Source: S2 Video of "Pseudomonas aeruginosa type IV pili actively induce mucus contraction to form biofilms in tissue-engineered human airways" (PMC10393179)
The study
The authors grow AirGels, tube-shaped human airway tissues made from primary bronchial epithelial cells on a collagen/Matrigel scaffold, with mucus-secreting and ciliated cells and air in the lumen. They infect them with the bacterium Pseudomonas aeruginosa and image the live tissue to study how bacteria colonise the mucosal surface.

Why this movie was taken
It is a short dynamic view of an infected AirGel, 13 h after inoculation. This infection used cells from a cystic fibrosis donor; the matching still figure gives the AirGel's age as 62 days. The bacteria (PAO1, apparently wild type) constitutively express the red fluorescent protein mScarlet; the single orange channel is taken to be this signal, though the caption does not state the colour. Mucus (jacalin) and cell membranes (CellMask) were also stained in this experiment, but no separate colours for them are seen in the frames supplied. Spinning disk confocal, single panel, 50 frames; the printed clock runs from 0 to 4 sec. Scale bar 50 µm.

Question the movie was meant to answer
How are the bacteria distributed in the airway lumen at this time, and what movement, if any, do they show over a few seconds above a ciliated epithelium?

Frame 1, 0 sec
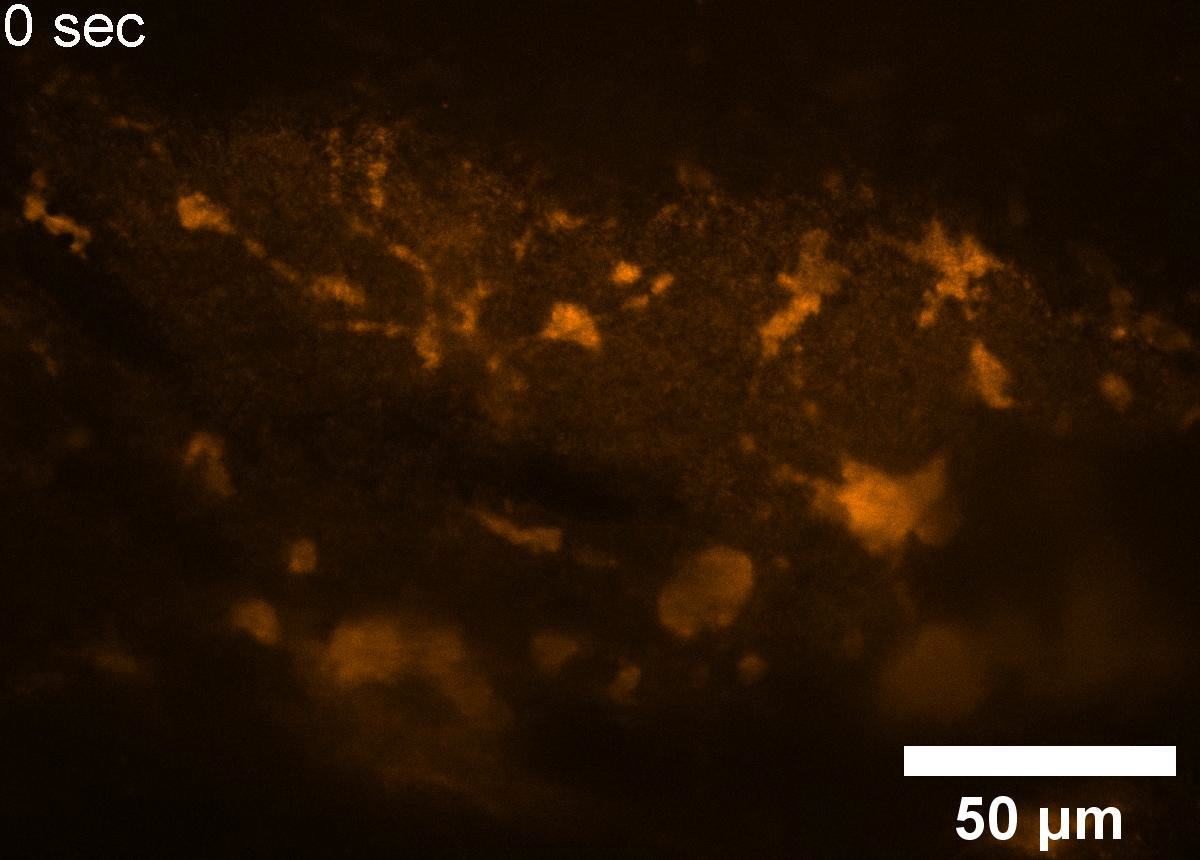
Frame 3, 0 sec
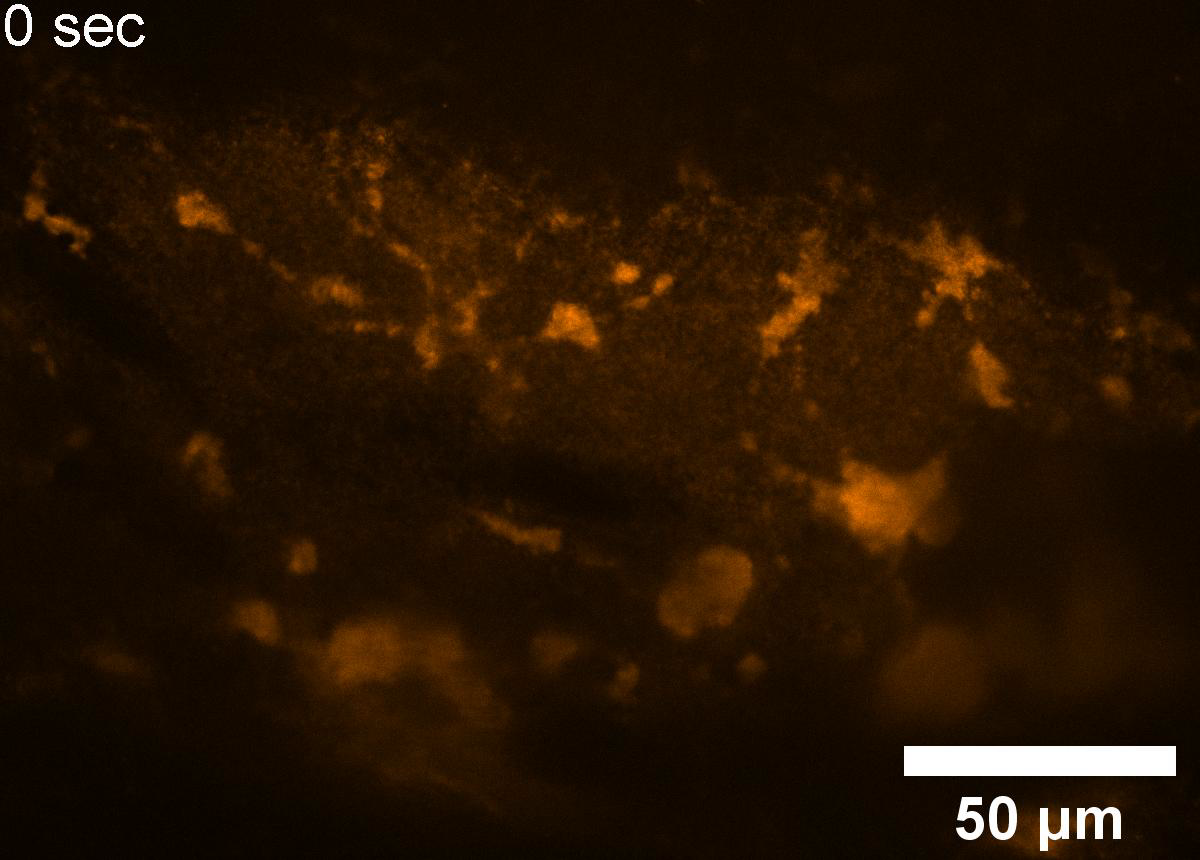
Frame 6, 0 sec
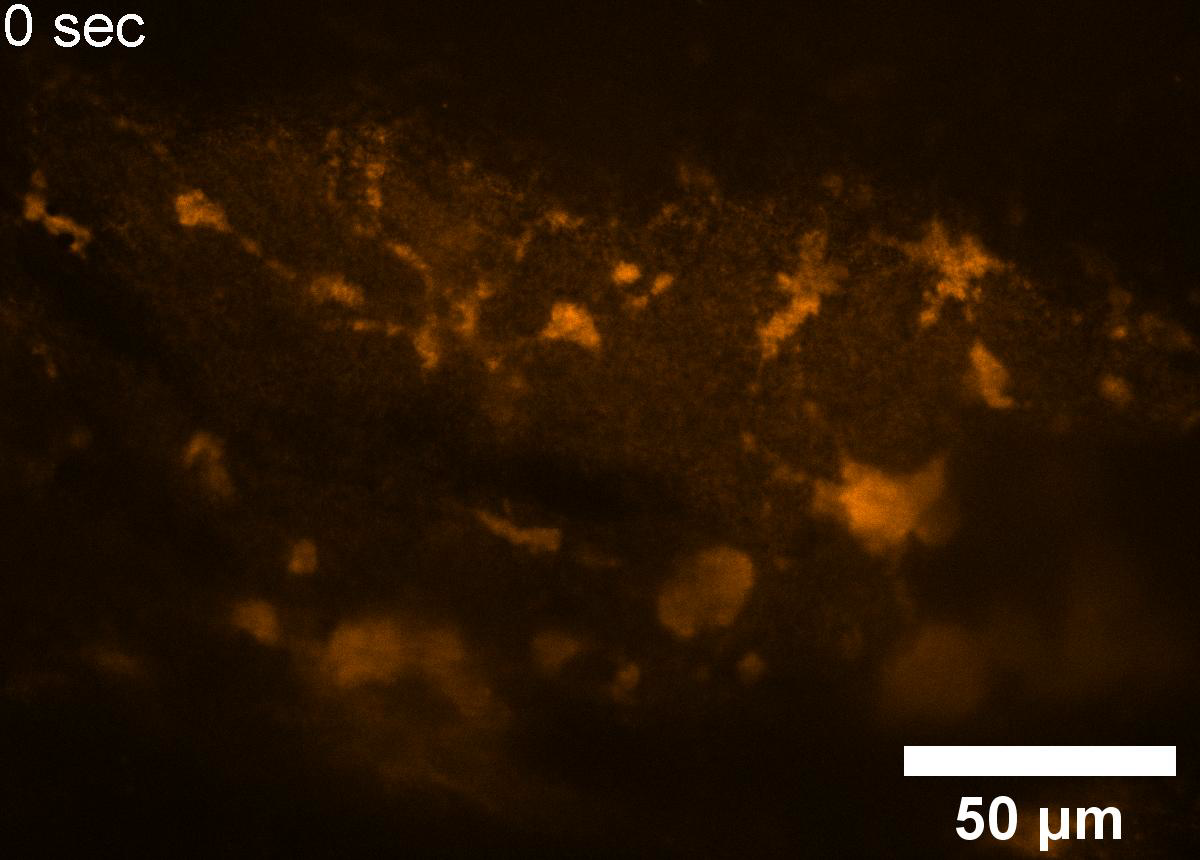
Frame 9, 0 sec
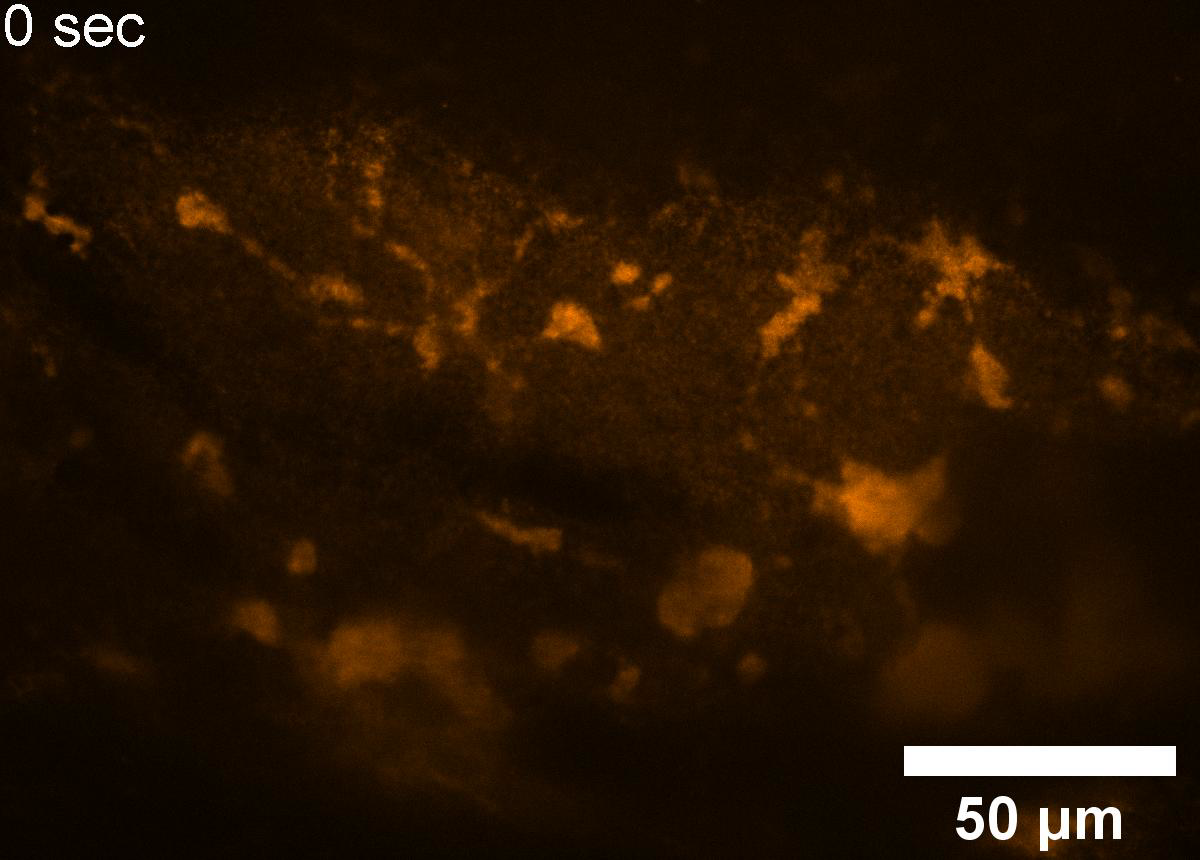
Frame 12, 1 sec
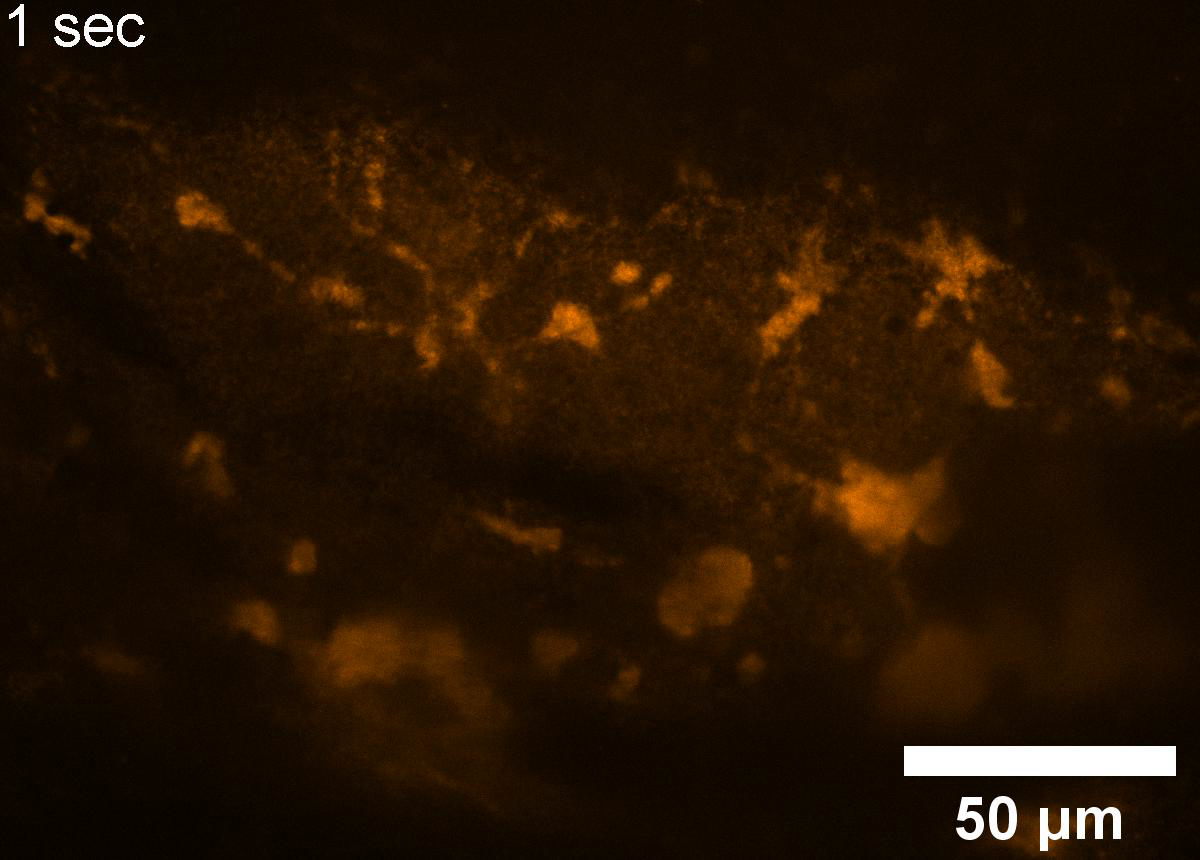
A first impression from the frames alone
Clusters have concave edges and pointed corners that run into strands, like a network held under tension. Seen: the angular mass has inward-curved sides and corners drawn into thin links, the branched cluster is star-shaped, and several strands meet at one junction. Known: clonal growth in a soft gel usually gives compact rounded colonies, and surface tension also rounds material. Inference: these shapes suggest material pulled toward or between nodes. The pull could come from ciliary drag, drying, mucus secreted as strands, or bacteria gathering the mucus they hold, for example with retractile pili. No contraction occurs in these 4.9 s, so the cause lies before the movie or is much slower.

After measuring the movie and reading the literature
Spiky bacterial clumps may simply follow the mucus
A few of the bacterial clumps in this movie really are star-shaped or pointed, but uninfected mucus in one control field is just as irregular, so the shapes alone do not show a network under tension.

The tests that would settle tension are missing: no strand was cut, and no CF mucus was followed from inoculation or shown uninfected at the same age. So the cause of these shapes is untested.

Seen: in this one movie, three named clusters, among 35-58 segmented objects, have clearly concave outlines. The angular mass and the branched cluster fill about 0.76 and 0.61 of their convex hulls, against 0.95-0.97 for small round neighbours; the median object is 0.90. Outlines repeat between movie halves and single frames. Links from corners to strands are only partly present: several arms end free, beaded lines break up at higher thresholds, and my ridge test failed to separate the mass from an oval control.

Distances in 7 of 7 node pairs changed by at most 0.33%. That agrees with the first reader, but at the paper's 0.5 um/min the expected change in five seconds is near or below the tracking noise, so it says little about slow pulling.

The other movies weaken the step from shape to tension. Uninfected mucus (three objects, one field, S8) is at least as non-convex as colonised mucus, 0.58-0.60 against 0.70-0.78. Pilus-less infection also has pointed, linked mucus (S7), and Fig 5d shows an angular patch with non-retracting pili. In S9, where hyperpiliated bacteria strongly contract mucus, median solidity rises from 0.80 to 0.91 and strands become beads. Against my reading, S5 and S6 do not round: green solidity is flat and S6 bacterial solidity falls, while S6 strands stay attached to a gathering node. Contracting gels with resisting boundaries do become concave. Tension therefore remains possible.

Inferred: the bacteria mostly outline mucus that was already irregular, after some gathering by pili (about 50%); contraction against attached strands is the main rival (about 30%). Fig 3a shows little mucus signal within the mass itself, and a round mucus lump beside one concave side.

The source paper already describes this network, pictures the same clusters and shows that retractile pili contract mucus. It does not analyse outline shape. Elastic strands under ciliary pull are known in CF pigs, and mucus threads gathering into assemblies in pig airways. What is left as new is small.

Side finding: the movie scale bar disagrees about three-fold with Fig 3a (46 against about 137 um for one distance), and 0.55 um/px from Methods fits the figure. Shape ratios are unaffected.

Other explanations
1. Pilus-driven contraction against attached strands makes the concave sides (about 30%). For: contraction needing retractile pili is shown in the paper (Figs 4-6); S6 keeps radiating strands while gathering; contracting square actin gels turn concave (PMC5067607). Against: S9 rounds; similar shapes without bacteria or pili; no strain measured here.
2. Ciliary pull on strands (about 10%). For: shown in CF pig airways (PMC9060506); nodes jitter here. Against: no sustained displacement or recoil in 4.9 s; the angular mass moves least (SD 0.10-0.14 px).
3. Optical section or abutting bodies (about 7%). For: in Fig 3a a round mucus lump lies beside the concave right side of the mass. Against: does not explain the branched cluster.
4. Drying or toothpick damage (about 3%). For: toothpick inoculation. No direct evidence.
Clonal growth alone is unlikely: the paper reports fusion outpacing growth.

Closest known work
Nearest: PMC10393179 (opened; source). Same mass pictured, network and pilus contraction reported; outline shape not analysed. PMC9060506 (opened passages): elastic mucus strands pulled by cilia recoil in CF pigs; tension shown, but gland strands and no bacteria. PMC8620232 (opened passages): mucus threads gather into assemblies in WT and CF pig airways; no bacterial clusters. PMC5067607 (opened passages): contracting square actin gels become concave; physical analogue only. PMC10661087 (abstract only): mucus strands stick and reorient. Left as new: only the shape measurement of three clusters and the untested idea that shape reports anchoring.

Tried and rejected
Contraction within the movie: none found in 7 of 7 pairs, but too insensitive for the paper's slow speed. First tracking script failed on a library argument. Angular ridge test: not specific, the oval control also peaks. First S8 uninfected measurement returned nothing and was redone. 'Contraction always rounds' rejected: S5 and S6 did not round. Searches for pilus-made network tension and star-shaped active-gel clusters gave no direct bacterial precedent, within open titles and abstracts only.

